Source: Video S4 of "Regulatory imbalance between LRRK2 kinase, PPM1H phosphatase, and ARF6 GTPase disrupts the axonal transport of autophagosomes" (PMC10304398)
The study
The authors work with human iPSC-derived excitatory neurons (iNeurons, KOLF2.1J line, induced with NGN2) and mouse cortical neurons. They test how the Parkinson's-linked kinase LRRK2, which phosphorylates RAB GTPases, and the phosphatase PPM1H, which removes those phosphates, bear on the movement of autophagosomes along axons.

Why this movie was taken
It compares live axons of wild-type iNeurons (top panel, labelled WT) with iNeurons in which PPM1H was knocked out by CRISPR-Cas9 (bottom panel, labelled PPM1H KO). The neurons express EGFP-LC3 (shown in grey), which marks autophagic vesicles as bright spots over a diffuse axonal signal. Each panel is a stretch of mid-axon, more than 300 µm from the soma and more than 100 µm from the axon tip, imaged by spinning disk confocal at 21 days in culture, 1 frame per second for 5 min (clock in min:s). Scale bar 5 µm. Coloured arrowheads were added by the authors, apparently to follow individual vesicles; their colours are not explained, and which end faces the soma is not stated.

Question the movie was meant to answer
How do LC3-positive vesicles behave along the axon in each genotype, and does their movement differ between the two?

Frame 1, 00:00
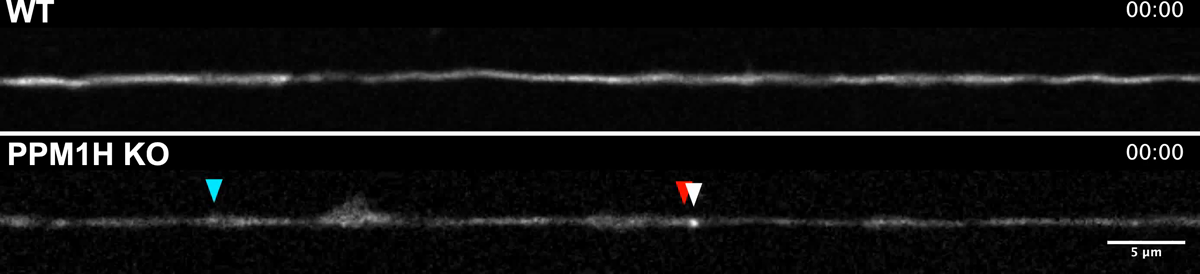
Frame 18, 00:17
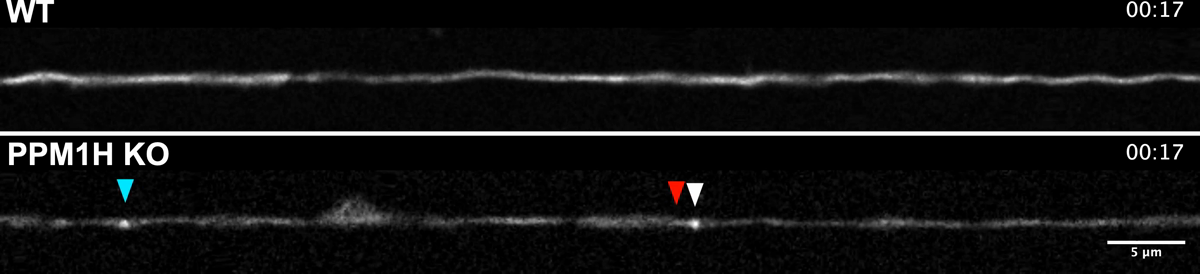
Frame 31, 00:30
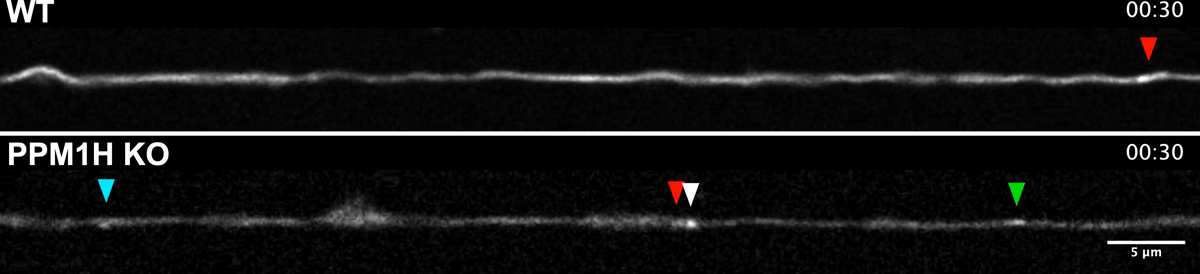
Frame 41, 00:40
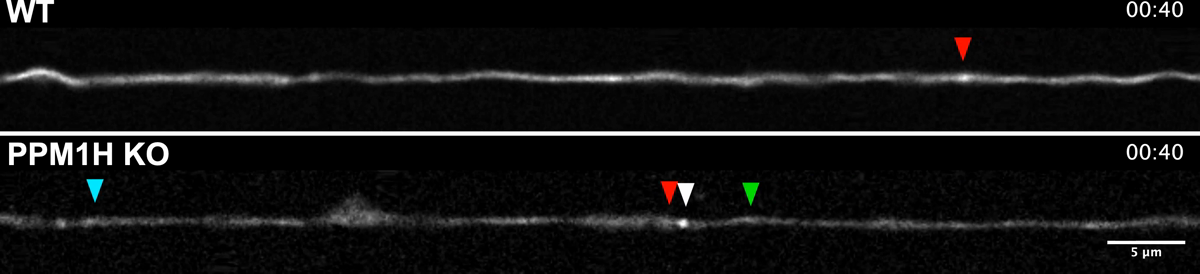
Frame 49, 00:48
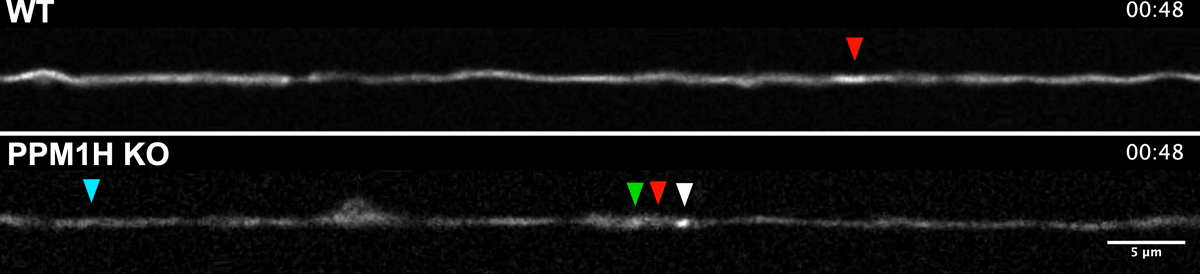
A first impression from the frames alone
The stalled vesicle is confined on one side only, as if by a wall at a fixed LC3 spot. Seen: in the close-ups a weak LC3 spot sits at the end of the thickened stretch and keeps the same place whenever it is resolved (hinted at 00:08, clear at 01:26, 02:08, 02:51, 03:42 and 04:08-04:56). The stalled vesicle is on the entry side of it in every resolved frame. It comes up against the spot (about 00:34-01:25 and 03:34, when the signal is brightest), backs off by up to about 2 µm (04:21), and never passes. Established: symmetric motor competition or a simple central tether would not predict a sharp limit on one side. Inference: the fixed spot, or the abrupt change from thin to thick axon there, is a barrier or docking site, and the vesicle repeatedly pushes against it. The notes explained the stall by motor balance or a tether and did not describe the fixed spot. The faint runner did pass here, so the barrier would be partial or specific to certain cargo.

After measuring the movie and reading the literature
Stalled autophagosome stays beside one fixed spot
In one nerve fibre lacking the enzyme PPM1H, one stalled waste-carrying vesicle stays on one side of a faint fixed spot for five minutes, but other vesicles leave or cross that site and five of its twelve approaches turn back early, so a true wall is not shown.

What cannot be tested comes first: the movie has one channel, so neither the nature of the fixed spot nor axon calibre can be established, and the one repeat test failed (0 of 5 stalled vesicles in three other movies). Everything below concerns one vesicle in one PPM1H-knockout axon.

Autophagosomes in mid-axon normally run toward the soma, left here according to Figure 3A. This vesicle hardly moves. The first reader proposed that it is held on one side by a wall at a fixed LC3 spot.

The geometry is largely real. A weak LC3 spot stays at x=677-678, about 0.4 um inside the end of a thick segment, in 5 of 5 time windows with the vesicle away. The vesicle lies at or left of 680 px in 0 of 286 tracked frames, and spends 29% of the time in the leftmost 12% of its range against 4% in the rightmost. The cyan vesicle in the same axon shows 3% and 4%. Drift is under about one pixel. Sign-flipped random walks give such dwell in 1.6% of runs, but equal skew in 5.6%; the test is post hoc.

The wall reading is weaker. The vesicle makes one clear retrograde step that stops at the site near 00:31 and stays until about frame 165. Of twelve left turns, seven reach the site and five stop 0.4-1.4 um short, five of the last six among them. The bright moments taken as pressing have other likely causes: overlap with the object marked red, which then leaves on the soma side; the green runner crossing; and, at 03:34, probably another runner that Figure 3A draws crossing. Until 00:33 the red vesicle itself occupies the spot. Spot and vesicle merge below about 0.3 um. Among other stalled vesicles, one in R1441H is lopsided to the opposite side (5%/21%).

The reader did not report that the stretch between spot and vesicle darkens with time at equal vesicle position (26.0 to 15.3 grey levels). A narrowing neck or an LC3-free organelle would fit; neither is tested, and early blur contributes.

Figure 3A plots this vesicle, but the passages read explain stalling by motor tug-of-war and mention no spot or one-sided limit. Stalling at stationary organelles, narrow calibre or microtubule ends is an established idea; the nearest paper opened is the crowding review PMC6823667. What remains new is only this instance.

A contributing local impediment is about 45% likely, motor imbalance without a wall about 40%.

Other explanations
1. Motor imbalance or weak attachment without a wall (about 40%). FOR: authors' tug-of-war model; later turns at no fixed place (5 of 12 short); stalls elsewhere are skewed either way (-0.34 to +0.78). AGAINST: the left limit and dwell, low null probabilities for dwell.
2. Tether to, or prolonged contact with, the fixed LC3 object, later released (about 10%). FOR: tight hold in frames 36-165 (sd 0.19 um), then wandering. AGAINST: a tether alone does not explain one-sidedness; no second marker.
3. Imaging artefact: the spot is only the bright edge of the thick stretch, or merging makes the limit (about 5%). FOR: small excess, merging below 0.3 um, other static peaks. AGAINST: peak at 677-678 in 5 of 5 windows, visible punctum, negligible drift.

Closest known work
Nearest opened: PMC6823667 (passages read), review of axonal crowding: stationary cargo, mitochondria, actin-rich regions and microtubule ends can stall passing cargo of any type. Same: a local obstacle stalls cargo. Left as new: only this instance, one PPM1H KO autophagosome kept on one side of a fixed LC3 spot.
PMC12312394 (opened): LRRK2 transport review; considers microtubule-bound LRRK2 roadblocks unlikely at endogenous levels and attributes autophagosome defects to motor imbalance, which speaks against a barrier reading.
PMC10304398 (source, opened): stalling explained by tug-of-war.
PMC4695265 (Che et al. 2016, cargos slow when crossing stationary organelles): tried, not in the open collection; known only by title.
PMC7873188 (abstract only): vesicles pause at microtubule ends. PMC6245579 (abstract only): small-calibre axons oppose transport.

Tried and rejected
Drift as cause (below 1 px). Repeated frames (none). Brightness peaks as evidence of pressing: they coincide with other LC3 objects overlapping or crossing. Hard wall for all cargo: rejected by crossings and short turns. Repeat in other movies: 0 of 5 stalled vesicles, one lopsided the opposite way. A velocity-matched search found a faint runner at about -20 px/s entering near frame 190 (score 17.6; all tried lines median 6.3, sd 3.0), but I could not follow it through the site in the pixels, so its crossing rests on Fig. 3A. The vesicle sits up to about 4 px to one side of the axon midline in frames 169-185; not pursued.

